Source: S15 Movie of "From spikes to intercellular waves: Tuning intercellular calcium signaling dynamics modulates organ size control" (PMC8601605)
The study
The authors combine computer modelling with live imaging of the Drosophila larval wing imaginal disc to ask how calcium signalling is organised across a growing organ, and how insulin and G-protein (Gαq) signalling affect it and organ size.

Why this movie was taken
It is the control for a set of genetic perturbations of insulin and Gαq signalling. A third-instar wing disc (about 6 days after egg laying) is cultured ex vivo in Grace's medium with low 20E (ecdysone), without fly extract. nub-Gal4, active in the wing pouch, drives the calcium sensor GCaMP6f (shown in grey, brighter when calcium rises) and UAS-RyR RNAi, used as the control line. The text suggests the driver line may also carry mCherry; the caption does not list it. Single panel, spinning-disc confocal, 20x. The methods give one frame every 10 s for 1 h, which fits the 361 frames; the printed clock reads 00:00 min in both first and last frames, so it seems not to advance. Scale bar 100 µm.

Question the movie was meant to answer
What does the calcium signal do over time in an unstimulated control disc, and, if it changes, where and how far?

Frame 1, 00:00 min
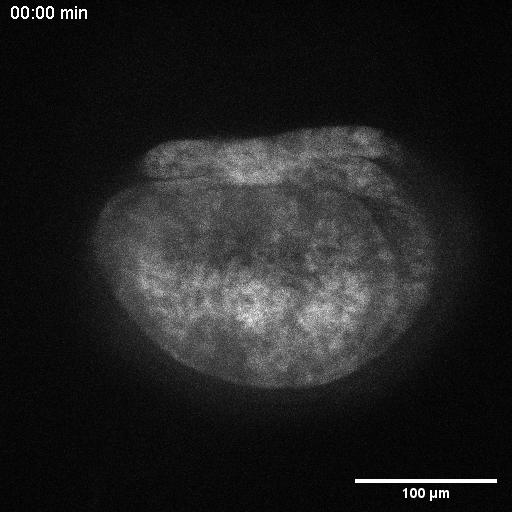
The wing pouch, the part of the larval disc that will become the wing blade, is a folded epithelial sac whose main layer is tall, tightly packed columnar cells. nub-Gal4 expresses GCaMP6f there, so the oval, roughly 240 µm across, is essentially the pouch, and the folded strip along one edge is probably neighbouring hinge tissue.

In other work on this disc, Gαq activates PLCβ, which makes IP3. IP3 opens receptors on the ER, calcium floods the cytosol, and SERCA pumps it back. Gap junctions let IP3 and calcium pass to neighbours, so activity can stay in single cells, spread locally or cross the organ as waves. RyR knockdown serves as the control, presumably because this release depends little on RyR. Without fly extract, which is known to provoke strong waves, the film tests what the pouch does unprompted.

At this moment the pouch shows a modest, uneven GCaMP6f signal: a broad band with two brighter multicellular patches on the side away from the fold, a dimmer centre, and raised signal in part of the folded strip. No sharp wavefront or isolated flashing cell stands out. The patches could be calcium already raised in groups of cells, but uneven sensor expression or tissue curving through the focal plane would look similar; only change over time can separate these.

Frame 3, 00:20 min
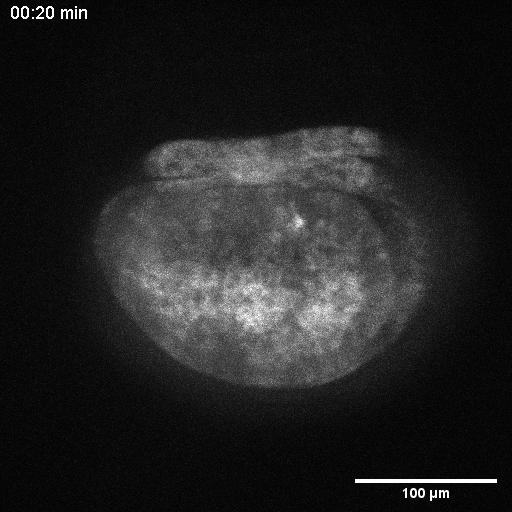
A small group of cells in the dim part of the pouch near the fold raises its cytosolic calcium in two steps. At 10 s GCaMP6f rises in a small, slightly elongated spot; by 20 s that spot has mostly dimmed and a much brighter one, about 7 µm across, stands about 9 µm away, on the side toward which the first was elongated (the clock does advance, and reads as minutes:seconds at the 10 s frame interval). The tissue does not shift sideways between these frames, so calcium or IP3 probably passed through gap junctions to a neighbour, although two cells firing independently would look the same. In other work, local bursts in this disc cross one or two cell diameters at about 0.5 µm/s (PMC4980486), a similar pace.

A rise this quick is too fast for new sensor synthesis and fits calcium entering the cytosol, probably from the ER. IP3 receptors are one route, but spikes in discs cultured without fly extract persisted under the IP3-receptor blocker 2-APB in another study (PMC5317010), so the route is open.

Beyond this pair no front spreads. The two broad patches hold their shape and position over these 20 s, making them more likely a sustained calcium level or uneven sensor than brief spikes.

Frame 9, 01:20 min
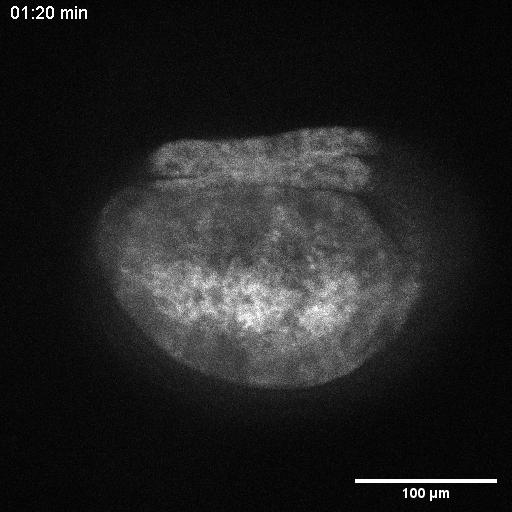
The pouch cells that fired have already cleared their calcium: almost no GCaMP6f rise remains at 00:30 and none returns through 01:20. Each of the two neighbouring spots was bright in a single frame, so each cell's transient lasted roughly 10-20 s, as finely as 10 s sampling can tell. SERCA refilling the ER, once the calcium source closes, would explain so quick a fall. Because the surrounding texture stays in place, a focus shift now looks unlikely as the cause, and so does lasting damage.

No further cells fire, so the activity stopped after one apparent step between neighbours. The faint streak of cells beside the spot was there before and persists. Whatever crossed gap junctions next probably stayed below the threshold for further release.

In the folded strip, the brighter middle patch fades gradually over this minute. A slow return of raised calcium to baseline across many cells fits, but slight movement of the fold in depth could contribute. The two broad pouch patches barely change, again favouring a sustained level or uneven sensor.

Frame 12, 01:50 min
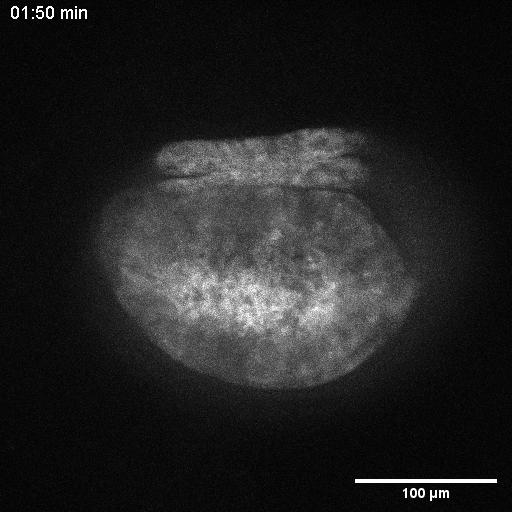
The pouch stays quiet: no cell or cluster produces a new calcium transient between 01:20 and 01:50, and nothing spreads from the site that fired earlier. Without extract, IP3 production probably remains too low in most cells to trigger release.

The one clear change is mechanical rather than a calcium signal. Between 01:40 and 01:50 the epithelium appears to move or relax slightly in depth. The folded strip shortens at both ends and the pouch margin draws in on one side, while the bright band narrows at both ends at the same time. A calcium drop would not reshape the tissue outline, so at least part of the dimming probably comes from cells leaving the focal plane. A small contraction of the disc could contribute.

This makes tissue curvature a stronger partial explanation for the broad patches than my earlier notes allowed. The persistent core of the band still fits sustained calcium or uneven sensor expression.

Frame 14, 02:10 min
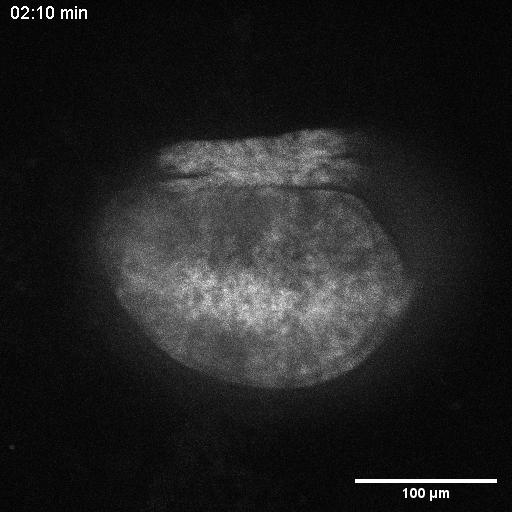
The pouch still produces no new calcium spike or travelling front. Instead, GCaMP6f falls gradually across the bright band over 20 s, most strongly in the smaller of its two patches, which is dimmer at 02:00 and by 02:10 stands out only weakly from the cells around it. The middle of the folded strip keeps its signal, so sensor bleaching or a general loss of light does not explain this.

One reading is that these cells are lowering a raised calcium level together as SERCA and plasma-membrane export outpace release, a much slower change than the earlier single-site spike. However, the tissue is still shifting: the strip's ends keep receding, the pouch margin changes beside the fold, and fine cell texture in the band softens. Cells are therefore probably also moving through the focal plane, and the two causes cannot be separated yet.

The smaller patch's fading makes fixed differences in sensor expression alone a weaker explanation for it than I suggested earlier.

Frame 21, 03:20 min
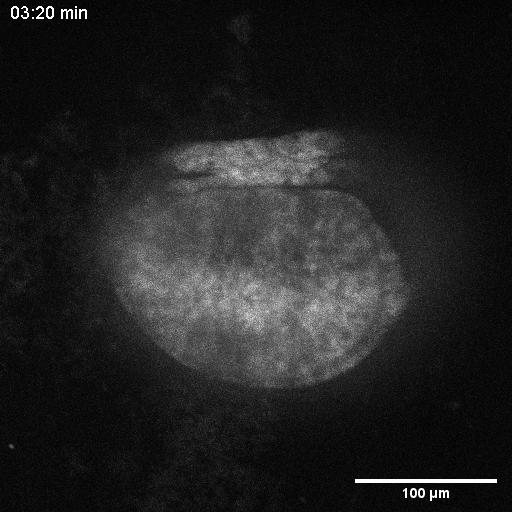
The pouch launches no wave and no bright spike. One faint candidate appears just on the fold side of the band at 02:40, where GCaMP6f rises by roughly a third in a spot about 4 µm across and fades by 03:00. It is probably a weak, brief calcium rise in one cell, with no response from its neighbours.

The main change is a slow fall in the band, where the main patch fades from about 02:30 until only a small core stands out at 03:20. The fall has no moving edge, and its slow pace over about a minute contrasts with the local transient that cleared within seconds. Cells in that patch could be easing down from a raised calcium level, with SERCA and plasma-membrane export slightly ahead of release.

Movement in depth is now better supported, though. Faint material outside the disc gradually comes into view, the folded strip keeps shortening at its ends while its middle stays bright, and cell texture blurs in the fading patch but stays crisp on the opposite flank. The disc is therefore probably tilting or settling through the focal plane, so I would treat this fading as weak evidence for a calcium fall.

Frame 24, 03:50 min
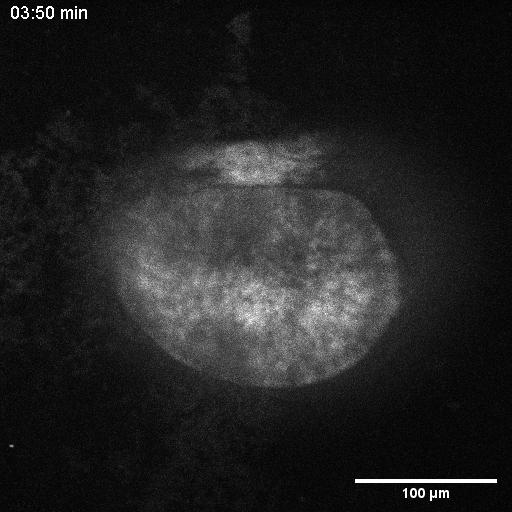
The pouch stays quiet, with no new single-cell spike or travelling front. The slow fading in the band has reversed: between 03:20 and 03:50 the core of the main patch and a neighbouring patch on the crisper flank brighten modestly together, while the dim region between them and the fold barely changes. That makes the earlier fade unlikely to be a lasting return of calcium to baseline.

The same groups of cells could be letting ER release edge ahead of SERCA again. Yet the folded strip keeps losing its ends until mainly its middle stays bright, the pouch margin draws in on that flank, and more faint material appears outside the disc. The disc is therefore still moving in depth, and cell texture sharpens as the patches brighten. The focal plane is probably passing through another level of these tall columnar cells. The main patch's persistence in place fits locally higher sensor level or resting calcium better than brief signalling.

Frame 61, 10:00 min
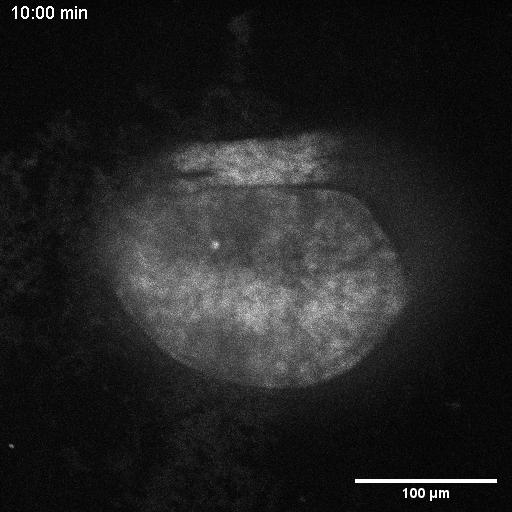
Single pouch cells, or tight pairs, keep firing at scattered sites. At 06:10 GCaMP6f rises by about two thirds in a spot 4-5 µm across on the fold side of the band, is fading at 06:20 and gone by 06:30. Fainter one-frame rises follow in cells on the opposite flank (06:30) and in the folded strip (06:40), and a thin, elongated group near the far margin brightens weakly at 08:20-08:30. At 10:00 a brighter spot, about 5 µm across and more than double its resting signal, stands out between the band and the fold; it was absent 10 s earlier.

None of these recruits a ring of neighbours, so gap junctions are not relaying them visibly. Rises that clear within 10-20 s fit brief release followed by SERCA uptake. How long the 10:00 cell stays high is not resolved yet, so stress there remains possible.

The two main patches keep their places for six minutes while softening slightly, as expected of a fixed sensor pattern or steady resting calcium under drifting focus or mild bleaching. The fold regains its ends gradually from about 07:00, so their earlier loss was probably reversible movement in depth, though a slow calcium rise there is not excluded.

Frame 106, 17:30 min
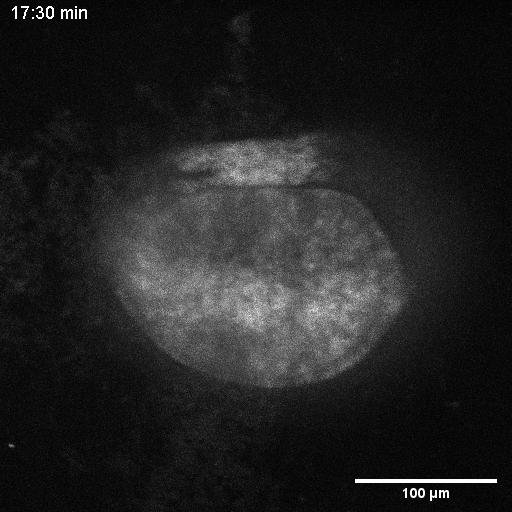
Pouch cells keep producing isolated calcium spikes rather than waves. The cell that was bright at 10:00 is faint at 10:10 and at baseline by 10:20, so SERCA probably restored low calcium and a dying cell with lasting overload is unlikely. At 16:40 the same cell or a close neighbour, within 5 µm, fires again for one frame.

Other sites fire in between: weakly on the flank at 11:00, in the dim region near the fold at 13:00-13:10, and inside the main patch, where one spot about 4 µm across rises at 14:40-14:50, falls and rises again at 15:10. Two pulses about 20 s apart suggest that a cell's store and release channels can recover that fast. At 16:20 the brightest rise of this interval, a doubling of GCaMP6f over roughly 8 by 5 µm near the opposite margin, probably involves two adjoining cells sharing calcium or IP3. It is fainter at 16:30 and then gone.

Spikes are therefore not confined to the dim central region, yet some sites reuse the same cells, which suggests locally raised excitability as well as chance.

The broad patches keep their places and shapes over these seven minutes, which further favours fixed sensor differences or steady resting calcium.

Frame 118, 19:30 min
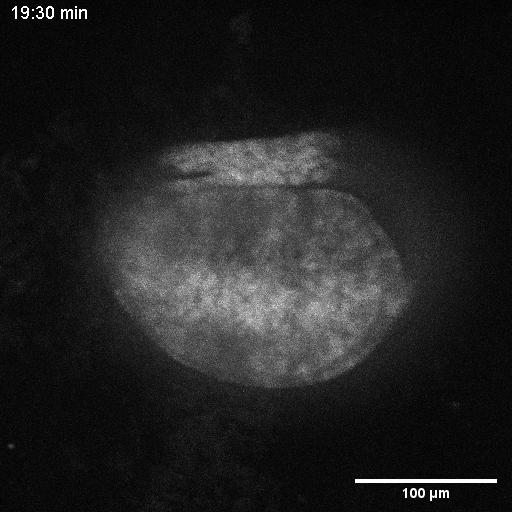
The pouch stays mostly quiet. No front crosses the tissue and no bright spike appears in these two minutes. At 17:50 GCaMP6f rises faintly, by about a quarter, exactly where cells near the margin fired at 16:20, so those cells probably release a little calcium again. It is close to the noise and lasts one frame.

The slow change is in the resting pattern. Over two minutes the main patch becomes a more continuous band, while the patch on the other flank loses contrast. Cells there could be shifting slowly between ER release and SERCA uptake. However, the folded strip lengthens at both ends while the faint material outside the disc fades, the reverse of the drift around 03:20-03:50. The disc is therefore probably moving back through the focal plane, bringing a different level of the epithelium into view.

The patches' changing outlines weaken my earlier claim that they keep fixed shapes, so their edges are poor evidence for calcium changes.

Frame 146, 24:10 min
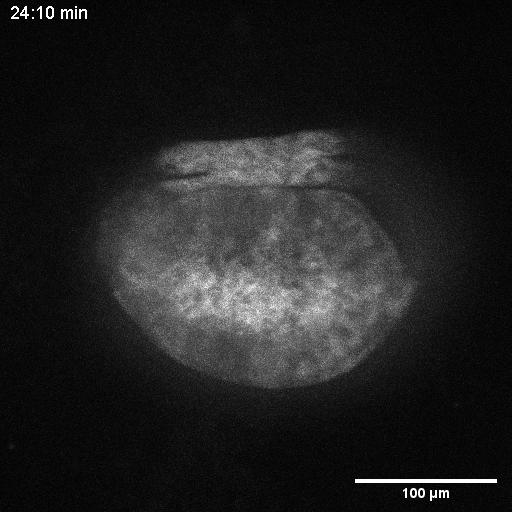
Two pouch cells, or tight pairs, spike while the tissue around them stays at rest. At 19:40 GCaMP6f rises by about half in a spot 4 µm across on the edge of the band away from the fold; it stays raised at 19:50 and is gone by 20:00. At 22:50 a similar spot on the fold side of the flank patch is bright for one frame only. Neither spreads, so brief release cleared by SERCA, without relay through gap junctions, fits both.

Separately, GCaMP6f rises across the main band, slightly from about 22:40 and most clearly between 23:20 and 24:10. The gain comes in many cells at once, in patches that already existed, with no moving front. The folded strip does not brighten with it, so a general change in light is unlikely. The cells could be raising resting calcium together, but over the same step the material outside the disc disappears, the strip extends and its clefts sharpen, and the pouch margin shifts at both ends. The disc has probably moved to a level where this part of the columnar epithelium is better focused.

In the dim region, a small cluster gradually stands out from about 21:50 and persists to 24:10, far slower than a spike.

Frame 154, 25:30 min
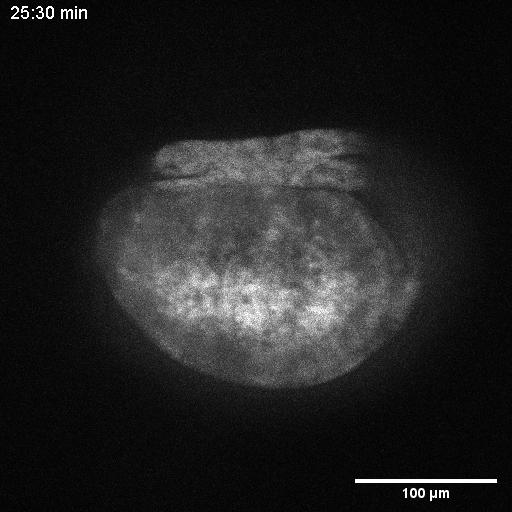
Two more pouch sites fire. One or two cells within the patch on the band's flank show GCaMP6f unremarkable at 24:20, a small intense spot at 24:40, slightly enlarged to about 6 by 4 µm at 24:50 and gone at 25:00. Such a pulse, lasting roughly 10-30 s, fits brief release followed by SERCA clearance. The slight enlargement could be calcium filling the cell or entering one neighbour through gap junctions, but no front follows.

At 25:20 the site between the band and the fold that fired at 10:00 and 16:40 fires a third time, again about 4-5 µm across and for one frame. The same cell or close neighbours are thus repeatedly excitable, perhaps from locally higher IP3 or fuller stores.

By 25:20-25:30 the cells beside the flank site, and the band generally, are brighter. A delayed local calcium rise is possible, but gains also occur far from the site and form no expanding ring. Meanwhile the folded strip lengthens, its clefts open and the pouch margin changes, so continuing movement in depth probably explains much of the gain.

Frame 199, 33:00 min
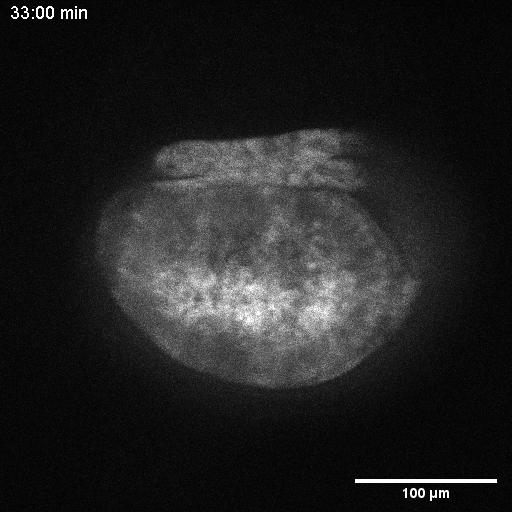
Pouch cells spike several times in the first two minutes of this interval, then fall quiet to 33:00. At 26:10 GCaMP6f rises by about a fifth over 8 µm within the flank patch for one frame, wide enough to be several adjoining cells firing together. At 27:10-27:20 and again at 27:40 the site between the band and the fold, already active at 10:00, 16:40 and 25:20, fires two pulses about 20 s apart. Its pulses now come closer together, so this cell or small group may be in a more excitable state, perhaps with IP3 or store content near threshold. A fainter one-frame rise also appears at the band's edge away from the fold at 25:40. None spreads.

The resting pattern stays constant. The folded strip, its clefts and the pouch margin barely move, and the band and flank patch hold their places and nearly their brightness. When the tissue stops drifting, the pattern stops changing too, which supports movement in depth as the main cause of the earlier gradual gains and losses. The brightening around the flank spike does not decay, making a delayed calcium response to it unlikely.

A tiny bright spot above the flank patch and the small cluster in the dim region also persist, probably from more sensor or steadily higher calcium.

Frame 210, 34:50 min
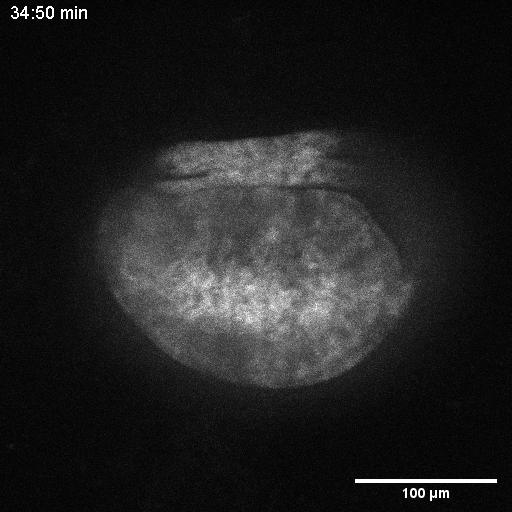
The pouch and fold stay quiet: no cell fires a convincing transient between 33:00 and 34:50. The tiny point in the folded strip at 33:20 is much sharper than any cell's calcium spike, saturated over about 2 µm with no halo, so it is probably a camera hit and tells us nothing about calcium. Real spikes in this disc blur over 4-8 µm.

The resting pattern holds until 34:30. By 34:50 the band's outer end and the flank patch dim while the strip loses its ends, the pouch margin draws in and faint material reappears outside the disc. The tissue has probably shifted in depth again, and the abruptness of this step, without a travelling front, argues against coordinated calcium clearance.

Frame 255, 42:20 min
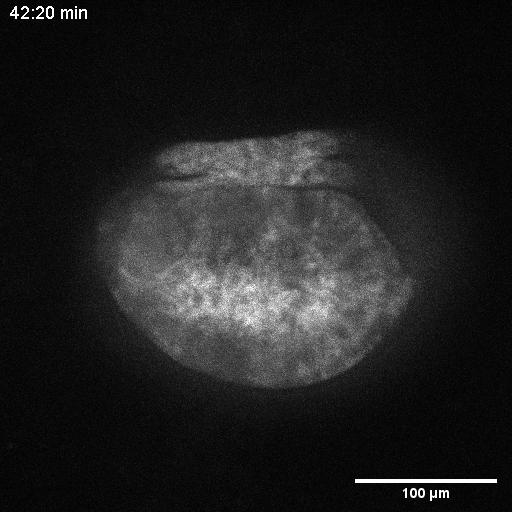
The pouch holds a nearly steady resting calcium state for seven and a half minutes, broken by one spike. At 37:10 GCaMP6f rises by about half in a spot 4 µm across at the outer end of the band, on the flank opposite the flank patch, for a single frame. One cell probably released calcium and SERCA cleared it within 10-20 s; its neighbours did not respond. No front crosses the tissue. Cells that fired repeatedly earlier, between the band and the fold, stay silent, so their burst of activity has ended.

The pattern is stable almost down to single cells: the small cluster in the dim region, the tiny spot above the flank patch and the few-µm dark gaps within the band all keep their places. Cells cycling through release and uptake would be expected to reshuffle such a mosaic, so lasting differences in sensor level or resting calcium fit better.

The fold and pouch margin also barely move, and the dimming at 34:50 has largely persisted. That agrees with the tissue settling at a new depth. The lack of a strong, progressive calcium rise gives no sign of widespread damage in culture.

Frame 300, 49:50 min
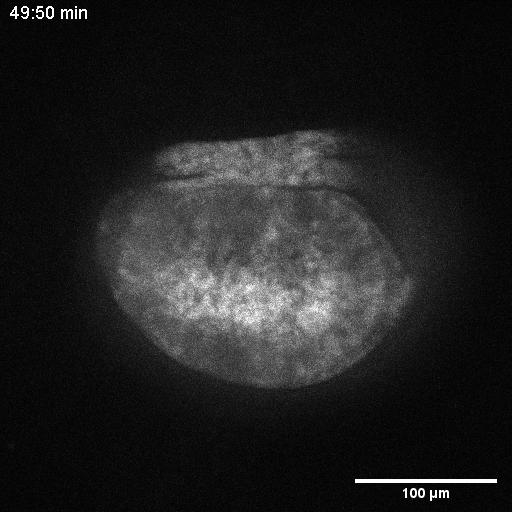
Pouch cells spike again at two sites that have fired before. At 42:50 the outer end of the band lights up within about 3 µm of the 37:10 site, so probably in the same cell; GCaMP6f rises by about half over 5-6 µm, is fading at 43:00 and gone by 43:10. Faint one-frame rises follow just outside the band nearby (43:10) and on the band's fold side (44:40). At 48:50-49:00 and again at 49:40 the flank patch fires where it did at 26:10, over up to 9 by 6 µm, so a few coupled cells probably release together. No front follows, but repeated firing at these sites suggests lasting local excitability.

One gradual change is also in the flank patch. Its outer part becomes a rounder, more compact group of cells about 25 µm across, clearest at 48:40-49:50, while adjoining cells on the fold side lose some GCaMP6f contrast. The nearby pouch margin draws in and shows a second contour inside it over the same minutes, so slow tilting or bending of the epithelium is the likelier cause than a calcium drift.

The main band, its dark gaps and the small cluster in the dim region hold their places, again fitting lasting differences in sensor level or resting calcium.

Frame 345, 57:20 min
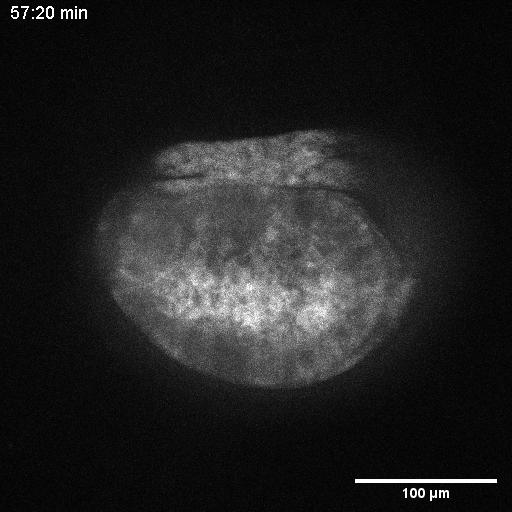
Pouch cells go on spiking singly almost to the end of the hour. GCaMP6f rises for one frame in spots 4-5 µm across at the band's far edge (50:10) and at its outer end (52:40), and most strongly at 57:00, by about two thirds over 7 by 5 µm on the band's fold side, a size that fits two adjoining cells. Fainter rises come from a site near the margin farthest from the fold (52:30 and 52:50), from the dim region (54:20) and from two points in and beside the band (56:40), one of them within 4 µm of the 57:00 site. Each clears within 10-20 s, as expected of brief release followed by SERCA uptake, and none becomes a front.

The rounded group in the flank patch neither spreads nor recruits its neighbours, so it does not behave like the start of a local wave. The tiny spot beside it, toward the fold, is a little crisper from 51:00 but persists to 57:20, far too long for a spike. The pouch margin on that flank bulges slightly outward, so slow tilting or bending of the epithelium probably still sets what is in focus.

So far this unstimulated control has shown about twenty clear, local events and no visible organ-wide signal.

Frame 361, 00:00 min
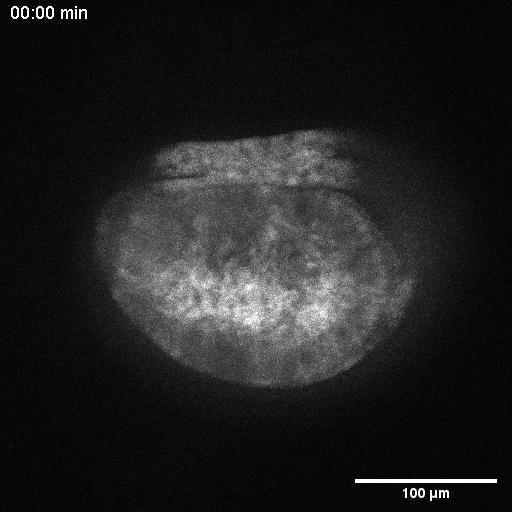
The pouch ends the hour in its resting calcium state: no cell fires a transient after 57:20, and no front crosses the tissue. The clock has simply rolled over at 60 min.

The main band, its dark gaps, the rounded flank group and the small cluster in the dim region all keep their places. The band is about a tenth brighter than after the step at 34:50, a slow gain without a front that could be a small rise in resting calcium or further settling in depth. The folded strip loses a little of one end and the pouch margin beside it softens, so slight movement in depth probably continues.

Over the hour, then, about twenty clear brief events, plus roughly ten fainter ones, arose at scattered sites, and three sites fired repeatedly. Activity passed at most to adjoining cells, so gap-junction coupling alone apparently did not turn local release into a wave in this unstimulated disc.

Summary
The wing pouch is a sheet of columnar cells coupled by gap junctions. In other work on this disc, organ-wide calcium waves need IP3 receptors, SERCA and the gap-junction protein Inx2 (PMC4980486). In this unstimulated control most cells stayed at rest for the hour, but small groups spiked from start to end: about twenty clear GCaMP6f rises and roughly ten fainter ones, each visible for one to three frames (10 s apart). The first appeared to step about 9 µm to a neighbour (00:10-00:20); the rest stayed within about 4-9 µm. Brief release followed by SERCA clearance probably explains them. The release route is open, because spikes in discs cultured without fly extract resisted an IP3-receptor blocker in another study (PMC5317010).

Most cells kept a patchy resting signal, with a bright band and a dimmer region toward the fold. Its gradual fades and gains (02:10-03:50, 19:30-25:30, 34:50) came with changes in the fold and pouch margin, so movement through the focal plane probably explains much of them.

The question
Calcium in this disc changes briefly and locally, never across the organ. Clear spikes came from about fourteen sites in the dim region, the band, the flank patch and near the margin. Most rose 20-80% above rest, and the strongest (00:20, 10:00, 16:20) about doubled or more. Three sites fired repeatedly, within 5 µm: between the band and the fold (10:00, 16:40, 25:20, 27:10-27:40), the flank patch (26:10, 48:50, 49:40) and the band's outer end (37:10, 42:50). No front crossed the pouch.

Events shorter than 10 s could be missed, and spread between two frames is hard to resolve. Movement in depth leaves slow changes in resting calcium unresolved. One disc cannot show what is typical, or how insulin or Gαq signalling matters.

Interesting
1. The band and dim region persist for an hour, and two other discs in this study show a similar band across the pouch, parallel to the fold. It is therefore probably patterned by position, perhaps along the dorsal-ventral boundary. Whether it reflects resting calcium, more sensor or tissue depth is unknown. Co-expressing a calcium-insensitive fluorophore, or using a ratiometric sensor, with z-stacks would separate these.

2. A few sites fire again and again, twice with pulses about 20 s apart, more than random scattering would suggest. These cells may have fuller stores, more IP3 or a special stage such as division. This is a guess. Membrane and histone markers, imaged faster and at higher magnification, would tell.

3. Some spikes (up to 9 µm) look wider than one columnar cell and may be shared through gap junctions. Inx2 knockdown blocked waves in other work but left sparkles in single cells or small groups (PMC4980486), so it should reveal whether coupling sets the size of a spike rather than whether it fires.

